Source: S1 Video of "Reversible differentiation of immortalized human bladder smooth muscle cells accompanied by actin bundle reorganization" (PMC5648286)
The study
The authors work with smooth muscle cells from human bladder. They start from purchased primary cells (HBdSMCs, from a 68-year-old male donor), introduce mutant CDK4, cyclin D1 and telomerase with lentiviruses to try to obtain a lasting cell line, and study growth, differentiation and actin organisation in culture.

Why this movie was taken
It is part of the basic description of the parental primary cells, before any genes were introduced. The cells are at passage 6, untreated and unlabelled. It is a single phase-contrast field with no fluorescent marker; grey levels show cell outlines and internal detail only. Cells were kept at 37°C under 10% CO2 and imaged on an inverted microscope with a 20x objective. One frame was taken every 15 min for 72 h (288 frames). No clock or scale bar is visible in the first and last frames, and the pixel size is not given. The growth medium for this recording is not stated explicitly.

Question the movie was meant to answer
How do individual cells in the primary culture behave over three days in shape, size, movement and division, and how alike are they?

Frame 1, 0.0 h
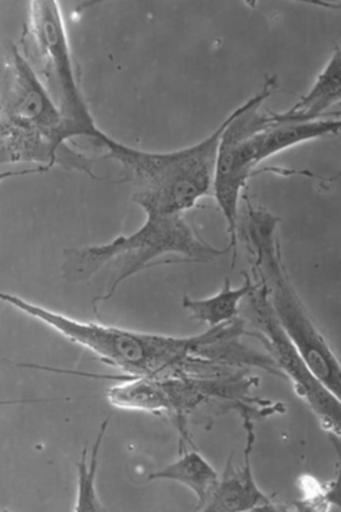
These are smooth muscle cells from the human bladder wall, where they normally lie in aligned bundles and contract by actomyosin to empty the bladder. In culture, smooth muscle cells typically lose part of that contractile programme and become flatter, migratory and able to divide. Each cell crawls by pushing out actin-driven lamellae, gripping the substrate through focal adhesions and pulling in its rear with myosin. The recording asks how uniformly passage 6 cells do this, before CDK4, cyclin D1 and telomerase are introduced to prolong their proliferation.

At the start the culture is sparse and already mixed. Long spindle cells lie beside a broad, many-armed cell at the centre and a much smaller stellate cell below it. The central cell's smooth, inward-curving edges between anchored arms suggest cortical tension, probably borne by actin bundles, which phase contrast cannot show. Thin, beaded processes look like tails or retraction fibres left by earlier movement, though one frame cannot give direction. The visible nuclei are oval with distinct dark nucleoli, so those cells are in interphase. One very bright, compact body near the lower edge could be a rounded dividing cell, a dying cell or debris; later frames may decide.

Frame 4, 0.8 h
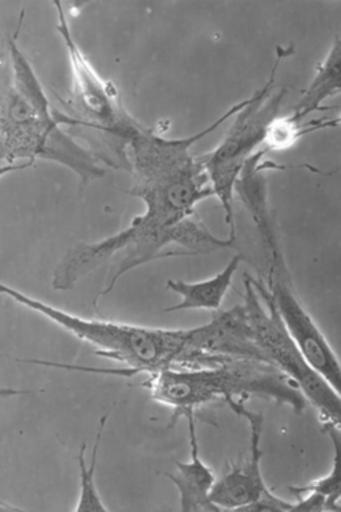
The culture is strongly motile, and one cell has probably entered mitosis. The spindle cell to the right of the central cell stayed elongated until 0.5 h, then within one 15-min interval pulled into a bright sphere, with thin fibres still radiating from it. In mitotic rounding, focal adhesions disassemble, cortical myosin tension rises and the cell swells, while retraction fibres mark the old attachment. Abrupt detachment or death could look the same; two daughters would settle it.

Elsewhere, cells show front–rear polarity. The upper-left cell pulls in its rear as its nucleus moves toward the centre, its retracting part thickening and brightening. The lower bipolar cell advances away from its bright trailing end behind a broad lamella. The right-hand spindle cell extends a smooth lamella toward the rounded cell, while the small stellate cell releases its contacts on that side. The central cell's nucleus barely moves. The bright body near the lower edge has vanished, leaving dark, flattened processes there, consistent with respreading, but its identity remains open.

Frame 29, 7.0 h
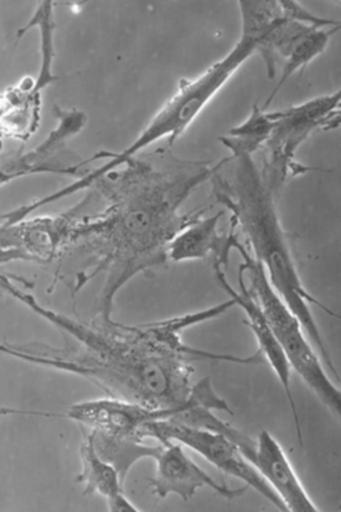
The cells share the same crawling machinery but use it very differently, so motility is clearly heterogeneous. The lower bipolar cell keeps one polarity axis, gliding steadily past its neighbours and opening bare substrate behind it. The right-hand spindle cell's nucleus travels steadily behind its lamella, supporting the front–rear polarity inferred earlier. By contrast, the former upper-left cell appears to dash across the central cell's upper border by 2.8 h, stretch into a long spindle, back up by 4.0 h, then creep forward again. Its front and rear probably compete for actin assembly and myosin tension. The small stellate cell repeatedly swaps arms, with little net progress, while the broad central cell drifts slowly and leaves beaded fibres.

The rounded cell is already elongated by 1.0 h and flat by 1.3 h, but crowding beside it leaves no traceable daughter pair, so mitosis is likely rather than shown. A cell entering at lower left seems binucleate, though overlap is possible. At the upper-left edge a flat cell is a smooth sphere from about 6.3 h and blebs vigorously at 7.0 h, which looks more like mitotic exit than death, though the field edge hides part of it.

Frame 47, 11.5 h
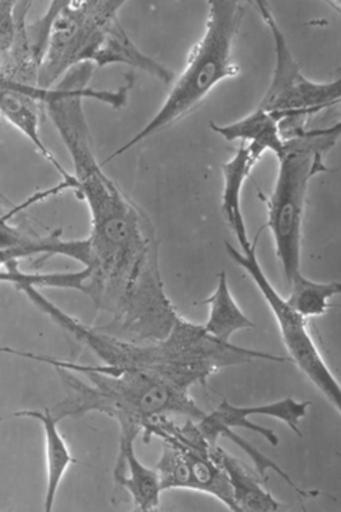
Brief rounding recurs, most likely as mitosis. A small stellate cell near the lower edge is a bright sphere at 7.8 h and is flat again by 8.5 h. The small cell beside the central one crawls away, pulls in its arms between 9.3 and 10.0 h, stays a smooth sphere to 10.8 h, blebs at 11.0 h and is elongated by 11.5 h. Sphere, blebbing and respreading follow the order expected of mitosis and its exit, but no daughter pair is clear in either case, so reversible loss of adhesion is not excluded. The blebbed upper-left cell apparently respread by 8.5 h, arguing against death.

Two nuclei travel side by side across the lower region for 4.5 h, strengthening the binucleate reading; failed cytokinesis is a likely origin, though unseen.

The central cell keeps its nucleus almost fixed while it contracts, then pushes a broad lamella toward the cell below. The right-hand spindle advances until about 8.5 h, then stalls beside neighbours at its front as its tail shortens, possibly contact inhibition. The upper spindle moves outward, retracting its long tail.

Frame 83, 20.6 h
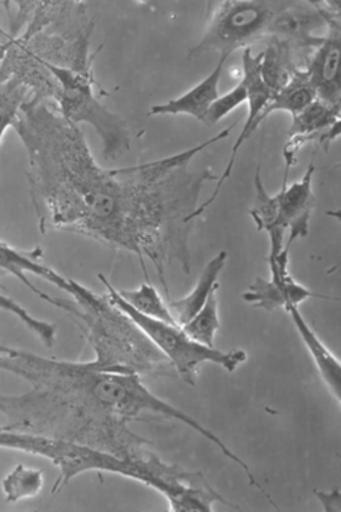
Division becomes the main event, and several cells complete it in view. A small cell below the central one rounds at 12.5 h, stretches into two lobes at 13.0 h and leaves two dark cells parted by a bright cleft by 14.0–14.3 h. On the right, one sphere at 13.8 h is two touching spheres at 14.0 h and two flat cells at 14.3 h. A lower-left cell, round at 12.3 h, has split into a pair by 14.0 h, and the upper cluster yields pairs at 16.3–17.1 h and 18.8–19.8 h. The bright rounded stage lasts only about 15–45 min before the daughters bleb and respread. In other cells, mitotic entry dismantles focal adhesions but leaves retraction fibres (PMC7423972), which helps explain such quick recovery.

The central cell does not divide but repolarises roughly at right angles. It pushes a new lamella into bare substrate by 14.6 h, while its old upper extension thins to a thread and detaches. The lamella becomes a fan with a taut, inward-curving edge by 17.6 h, then partly withdraws.

The right-hand spindle resumes travel into the upper-right cluster, so contact was at most a temporary brake. The paired nuclei stay together until about 18 h, then disappear, probably by migrating out. Small, dark cells gather below the central cell.

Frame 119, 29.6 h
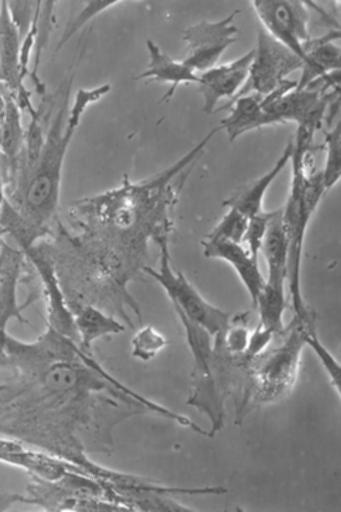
Division continues in several places. In the upper cluster an elongated cell rounds by 27.8 h, is two touching spheres at 28.1 h and two flat cells end to end at 28.6 h. Below the central cell, a small cell is a sphere at 26.1 h, oval at 26.3 h, blebs, flattens, and splits at a bright cleft by 27.8 h. Its daughters behave differently: one spreads against neighbouring cells, while the other stays small and ruffled at 29.6 h. In the right-hand chain, a cell round at 26.3 h respreads as a bar that is two bodies by 28.1 h. The furrow itself falls between frames, but cytokinesis explains each pair.

The central cell, which does not round, accumulates vesicles around its nucleus from about 21 h, dense by 25 h, then withdraws its broad right-hand margin into a narrow arm. Macropinocytosis, autophagy or stress could explain this, and it is not evidence of death.

The small dark cells leave their site below it within about three hours and join the chain on the right. The spindle beside them glides away, paying out a thread-like tail by 23.6 h. Two nuclei in a broad visitor at lower right at 28.1 h suggest another binucleate cell, or the earlier one returning.

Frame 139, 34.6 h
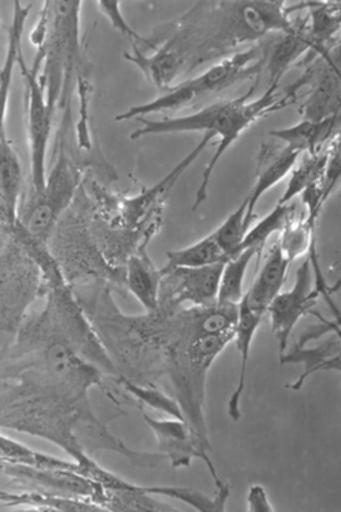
The crowding spindle cells begin to line up locally. The knotted chain on the right loosens into roughly parallel, elongated cells, and a many-armed cell emerges from the upper cluster by 32.9 h. Contact guidance between neighbours probably drives this, as in other smooth muscle cultures. Slim processes also probe the bare substrate below.

The broad visitor spreads, and from 31.4 h its two nuclei stay together around a cluster of refractile vesicles, turning about each other, which is strong evidence for one binucleate cell.

The ruffled daughter below the central cell at last flattens and crawls along neighbouring cell edges toward the bottom, so slow spreading did not mean damage. A dark neighbour, possibly its sister, migrates toward the right-hand group. One upper-cluster cell is a bright sphere at 31.4 h, and two small dark bodies lie side by side there by 31.9–32.1 h, a probable division. Another cell is rounding on the right at 34.6 h.

The central cell remains attached and vacuolated, its nucleus now hard to discern.

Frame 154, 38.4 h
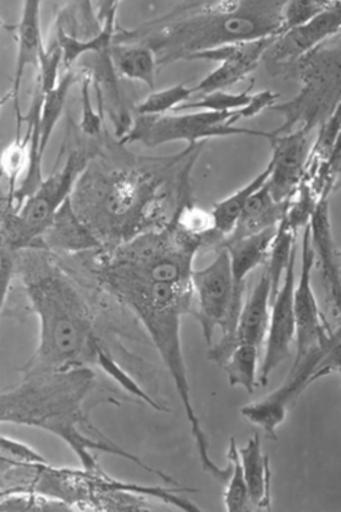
The crowded spindle cells strengthen their local alignment while adding new cells by division. On the right, the cell rounding at 34.6 h is two-lobed at 34.9 h and two dark cells by 35.1 h, which flatten side by side. In the upper cluster, the many-armed cell is one sphere at 36.4 h and two bodies at 36.6 h, then a slim and a broader cell lie parallel by 36.9 h. An upper-left spindle rounds at 36.9–37.4 h and two slender bodies follow, probably a third division. Long, nearly parallel cells now occupy the right side, their neighbours probably guiding actin protrusion along shared edges. One slender probing process thins and is withdrawn, while another cell pushes a dark, ruffled front into the bare substrate.

The central cell spreads again, closing its ragged margin with a broad lamella by 37.1 h. Its nucleus is visible once more among refractile vesicles, so the earlier withdrawal and vacuolation were compatible with survival.

The binucleate cell carries both nuclei up toward the central cell and leaves a long tapering tail, which a small ruffled cell passes on its way to the bottom.

Two more spheres are bright at 38.4 h, one beside the central cell and one at the left edge; neither outcome is visible yet.

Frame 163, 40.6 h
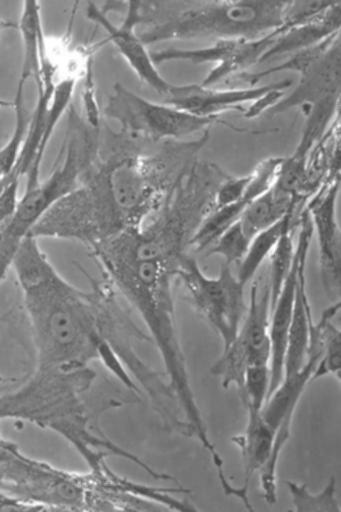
A division is caught step by step at upper left. One elongated cell pulls in its ends at 40.1 h, is a single large sphere at 40.4 h and two touching spheres trailing retraction fibres at 40.6 h. Rounding, then two equal lobes a quarter of an hour later, is what mitosis and cytokinesis produce; the fibres mark the mother's footprint and probably guide respreading.

A spindle cell bordering the gap right of the central cell goes through a similar rounding: elongated at 39.6 h, drawn in by 39.9 h, a sphere at 40.1 h and slender again by 40.6 h. A neighbour already lay beside it, so the slender cells there do not prove a daughter pair. Its short rounding does not argue against mitosis, because clear divisions in this culture are equally quick. The sphere beside the central cell had also respread by 39.1 h, but crowding hides any daughters.

The ruffled front on the right meets a small cell coming up from below, extending the aligned chain. The central cell's vesicles shift off its nucleus, and the binucleate cell keeps its nuclei paired.

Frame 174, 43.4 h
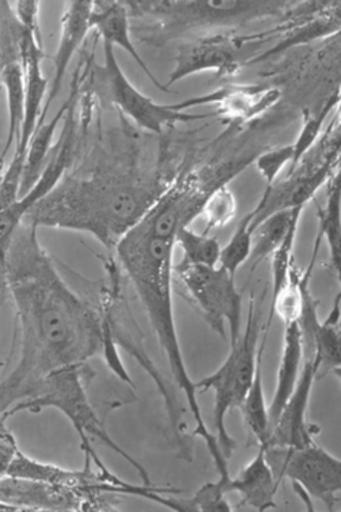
The upper-left division finishes: its touching spheres flatten into two adjacent cells by about 41 h, and both then lengthen along their neighbours. Three more cells round into bright spheres within the last half hour: one in the upper cluster, one beside the binucleate cell and one in the right-hand aligned chain. All were elongated at 42.9 h, and thin fibres or tapered ends still hold some to their old footprints, so adhesion is lost quickly but incompletely. They are probably entering mitosis, though no daughters are visible yet.

The broad cells behave more slowly. Lamellae, probably from the central cell and a neighbour at upper right, close the bare gap between them over about two hours. The central cell's vesicles gather along its border with the binucleate cell, leaving its nucleus clear. The binucleate cell keeps its paired nuclei and long tail. Within the right-hand group, bodies pull apart while narrow processes still bridge them, opening windows of substrate, so local alignment does not make a stable sheet.

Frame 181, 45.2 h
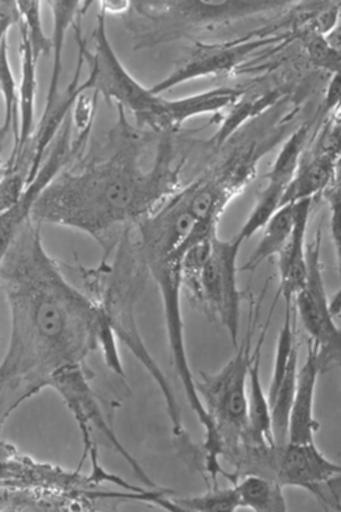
The rounded cells respread quickly, but their outcomes are hidden by neighbours. All three stay spherical to 43.7 h. The right-hand chain cell is flat by 43.9 h, the upper-cluster cell is by then stretching along its old track, and the cell beside the binucleate one goes from a swollen, refractile body to a thin margin by 44.2 h. Retained fibres probably guide respreading as cortical tension falls and focal adhesions re-form. The bright stage lasts well under an hour, as in cells here that left clear daughter pairs, so mitosis is the likeliest cause. No separating pair can be followed, however; two nuclei lie close together at the right-hand site by 45.2 h, but other cells were already there.

Contraction of the middle cell widened the bare gap beside it. Spindle cells from the right then move in, narrowing it by 45.2 h.

The binucleate cell's nuclei travel together toward its upper end while its tail remains extended. The vesicle row along its border with the central cell breaks up. Between them and the lower-left broad cell, a neighbour draws its wide rear into a narrow tail.

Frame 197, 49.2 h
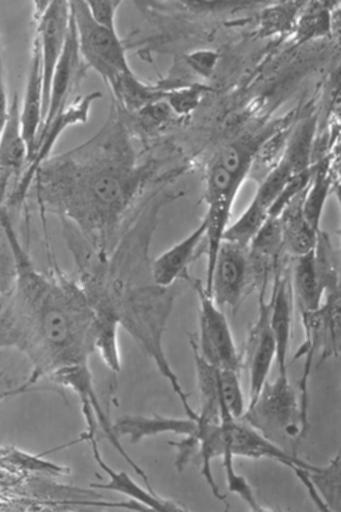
The binucleate cell finishes a slow repolarisation. Both nuclei travel together toward the upper cluster while its flank draws in, turning a broad body into a slim spindle. Refractile vesicles file into the narrowing rear behind them. Its long tail shortens, probably by myosin pulling against releasing adhesions, and by 48.4 h a small nucleated cell occupies its lower track.

A second small cell extends a blunt process past the binucleate cell from 45.9 h, then brings its nucleus through into the gap on the far side by 49.2 h. Crowded cells therefore squeeze past one another rather than simply stopping on contact.

Division continues among the spindle cells. One in the upper cluster is a bright sphere at 45.9 h and two-lobed at 46.2 h; it flattens by 46.4 h, and two neighbouring bodies spread at its site over the next hour, best explained by cytokinesis. Two spheres on the right at about 46.7 h and one in the cluster at 48.4 h also respread, without a daughter pair that can be told from their neighbours. The central cell keeps its place and has lost most refractile vesicles, supporting recovery from its vacuolated state.

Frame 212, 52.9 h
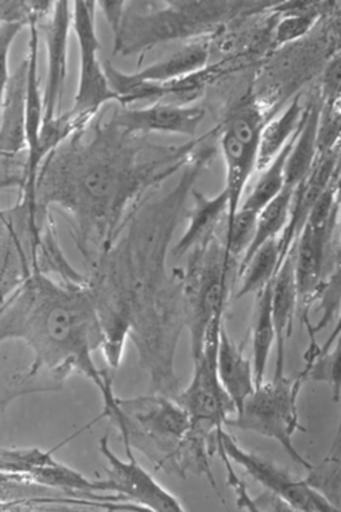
The right-hand spindle cells advance as a loose, aligned stream. They slide down alongside the binucleate cell, closing the bare slit at its flank by about 50.4 h, and by 52.9 h their long bodies lie nearly parallel. Bright borders still separate them, so they are probably guided by neighbours' edges rather than locked into a sheet.

The binucleate cell leads with its paired nuclei while its rear is drawn into a long thread, so the tail shortening I described did not continue; old adhesions probably still hold it. Beside it, the small cell that squeezed through loses its blunt front, which tapers, and by 52.9 h sprouts a branch toward the bare gap.

The broad cell below the central one reverses its earlier narrowing: its tail widens into a lobed lamella by 51.7 h. A spiky lower cell likewise flattens into a fan. An upper-left cell draws back to a thread at 50.4 h, is a bright, contracted body against the field edge at 50.7 h, and respreads by about 51 h; whether it divided is hidden there. No other rounding is evident, so division is less frequent than in the preceding hours.

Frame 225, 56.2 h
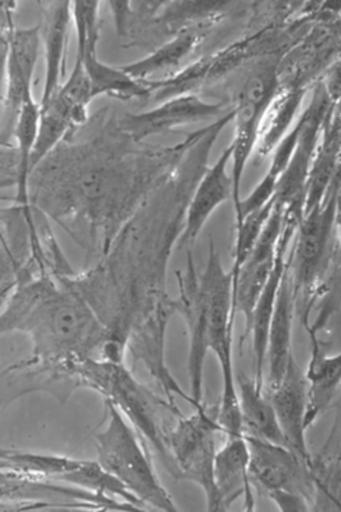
A spindle cell in the aligned stream divides with almost no interruption. It shortens at 55.2 h, is a bright sphere at 55.4 h, and by 55.7 h two dark bodies lie there with a bright cleft between them; by 56.2 h both have lengthened along the stream and are pulling apart. Rounding, cytokinesis and respreading thus fit within an hour, and the daughters take up the alignment of their neighbours.

The binucleate cell keeps moving up between its neighbours while its rear stays anchored. Its nuclei advance from almost side by side to nearly single file, probably squeezed by the narrowing body, and the thread behind them remains taut. Movement at the front therefore still outpaces rear release. Bare substrate reopens at its flank as the dividing cell rounds and a refractile, vesicle-bearing cell draws upward. The small cell that squeezed through fills out and shifts upward, toward the bare gap.

The broad cell below the central one again withdraws its lobed lamella, leaving a thread by 55.2 h, while a neighbouring cell's front collapses into spikes. Myosin pulling against remaining adhesions probably shapes both. Below, another cell stretches diagonally under the lower-left broad cell.

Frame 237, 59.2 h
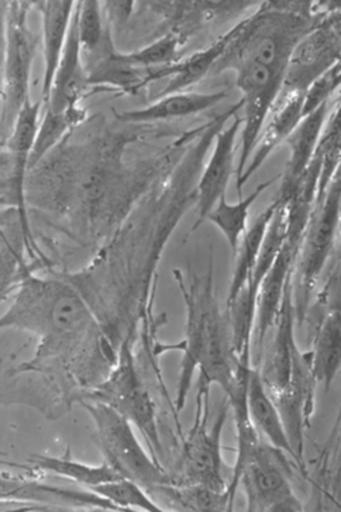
The binucleate cell finally frees its rear. Its nuclei keep advancing as a pair into its broadening front near the upper cluster, while the tail, still a long thread at 58.2 h, ends well short of its old track by 59.2 h. Adhesions at the far end probably gave way and myosin tension drew the thread in, though another cell's body hides the release itself.

That other cell emerges along the thread: a dark spike at 57.2 h becomes a small triangular cell by 57.7 h, then sends one slender arm up beside the aligned cells. Its origin is unclear: it may have crawled up the tail's track, or be the lower of the recent daughters, whose end had reached the thread, pushing across it. The refractile cell at the binucleate cell's flank flattens and extends a pointed process down to the retreating tail.

Below, a ragged lamella shrinks to a thread, leaving a taut, flared bridge to the spiky fan cell, which suggests contraction against a remaining contact. No bright sphere or daughter pair is evident.

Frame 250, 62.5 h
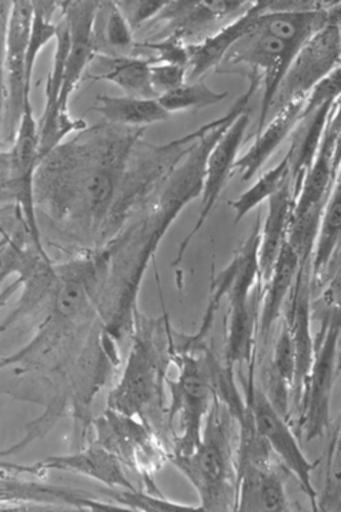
Division is seen here with unusual clarity. The isolated spindle cell above the central cell stays long and single until 60.7 h. By 61.5 h two rounded bodies touch at its site, one very bright. By 62.0 h two dark cells lie end to end with a bright cleft between them, and by 62.5 h both have flattened into tapered shapes. This fits rapid mitotic rounding and cytokinesis followed by daughter respreading, although the furrow and chromosomes are not resolved.

Other roundings follow the same short course: one at upper left at about 61 h, one in the upper cluster at about 62 h, and one at lower left that shows two centres at 62.2 h. Their daughters cannot yet be traced.

The binucleate cell keeps its nuclei paired and shortens its tapering rear further. The triangular cell elongates diagonally, joining the aligned cells. Below, the spiky fan cell draws back its arms, probably by myosin tension, enlarging the bare gap and leaving a small fragment there.

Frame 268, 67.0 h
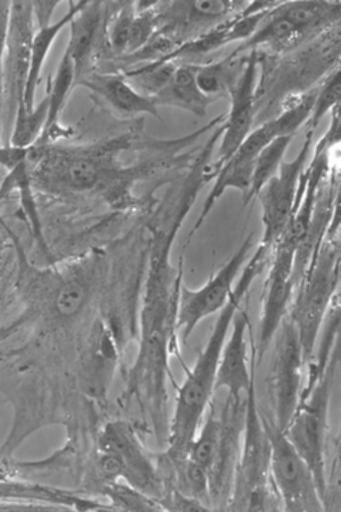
Division continues in the upper cluster. A compact, dark cell at 64.7 h is a bright, elongated body at 65.5 h, two small dark cells meet at a bright cleft at 65.7 h, and they still sit side by side at 66.2 h and 67.0 h, as expected after cytokinesis. Another bright cell nearby leaves only slender cells and no clear pair, and a rounding at the left edge at 65.7–66.0 h is also unresolved. The daughters from above the central cell appear to move apart, though crowding obscures the right-hand one.

Beside the central gap, the slim cell climbs toward the upper cluster while its tail joins the fragment and the lamella below by 64.0 h. As its body advances, this bridge thins into a beaded thread, probably stretched between retained adhesions. A branched cell at the gap's lower edge spreads across its base, narrowing it.

The central cell keeps its place but pulls its smooth right and lower margins into ragged, streaked edges from about 65.5 h, probably by myosin contraction against old adhesions. The binucleate cell's paired nuclei slide upward and become partly hidden by a spindle cell. At lower left, the bright, ruffled cell flattens. One cell at the right edge is newly rounded.

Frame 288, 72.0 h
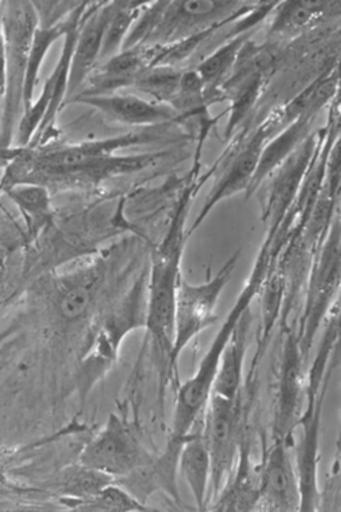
The culture ends as a mostly aligned but still restless population. The slim cell left of the central gap loses its broad upper lamella by about 69.5 h. What remains are dark, beaded branches and a three-armed foot on a taut thread, suggesting myosin contraction against the last adhesions. Its nucleus moves up and a bare arc opens beside its lower flank after 70.2 h, as it regains thin contact with the upper cluster.

The branched cell at the gap's base stops closing it: its right side withdraws, leaving spiky arms, while a refractile body moves up along its border and sits in or on it by 71.2 h. Uptake, stress or debris are all possible. The lower-left hole closes by about 70 h as neighbours spread.

The central cell's ragged territory resolves into tapered bodies, and the right-hand stream becomes slimmer and more parallel. The right-edge sphere is gone by 67.7 h without a visible daughter pair. Over three days, shared contractile and crawling machinery has produced strikingly different behaviour from cell to cell.

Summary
Bladder smooth muscle cells in culture move by pushing out actin-driven lamellae, gripping the substrate and pulling in their rear with myosin. This machinery is known from other work; phase contrast shows only its effects. At 0 h the culture is sparse, with spindle, stellate and broad many-armed cells. Over the first day spindle cells glide, reverse or stall, while the broad central cell stays nearly in place, repolarises by 14.6 h and becomes vacuolated from about 21 h, later recovering. From 12 h division is frequent: about fourteen cells round up and leave a recognisable pair, from 12.3–14.3 h to 65.5–65.7 h, and no new sphere appears after about 67 h. From 34.6 h crowding spindle cells align locally, probably guided by neighbours' edges, and by 72 h a nearly parallel stream fills the right side. A binucleate cell, followed clearly from 31.4 h, repolarises by 49.2 h and frees its long tail by 59.2 h. Division clearly adds cells, but its share cannot be separated from immigration in one open field.

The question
The movie shows clearly that the cells are not alike. Spindle, stellate and broad cells coexist at 0 h, and at 43.4 h broad, slow cells lie beside slim ones and a binucleate cell. Motility ranges from steady gliding or back-and-forth movement (0.8–7.0 h) to near-stationary spreading and retraction. Individual cells also change shape, so shape alone does not define stable types. Division is answered well in kind: a single cell rounds, elongates into two lobes and leaves two cells, with the bright stage lasting only about 15–45 min (for example 13.8–14.3 h, 26.1–28.1 h, 40.1–41.1 h, 55.4–55.7 h, 61.2–62.0 h). The dividing cells are mostly small spindle or stellate ones; the central cell and, from 31.4 h, the binucleate cell are not seen to divide. One field, crowding, unresolved roundings, cells crossing its edges and no scale prevent division rates, absolute sizes or population frequencies.

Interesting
1. A binucleate cell stays motile, keeping its nuclei paired (31.4–67.0 h), and is not seen to round while its neighbours divide. I am fairly confident it is one cell. Failed cytokinesis or fusion could explain it; earlier lineage tracking, a membrane label with H2B reporter, and mixed two-colour cultures would distinguish them.

2. Sister cells can differ at once. After the division below the central cell (26.1–28.1 h), one daughter spreads while the other stays small and ruffled for hours before crawling off. Unequal contact with neighbours, chance, or unequal inheritance could explain it; this is a guess. Lineage tracking with H2B and cell-cycle reporters would show whether such sisters later differ in division. The same reporters would settle the roundings without a visible pair, since interphase cells losing adhesion can also round and leave retraction fibres (PMC10165398).

3. The broad central cell stays nearly in place, with no division seen in 72 h, and becomes vacuolated before largely clearing its vesicles by 49.2 h. It could be senescent, more differentiated or transiently stressed; this is a guess. EdU, senescence-associated β-galactosidase and contractile markers after tracking would test the first two; dextran uptake and LC3 reporters would test the vesicles' origin.

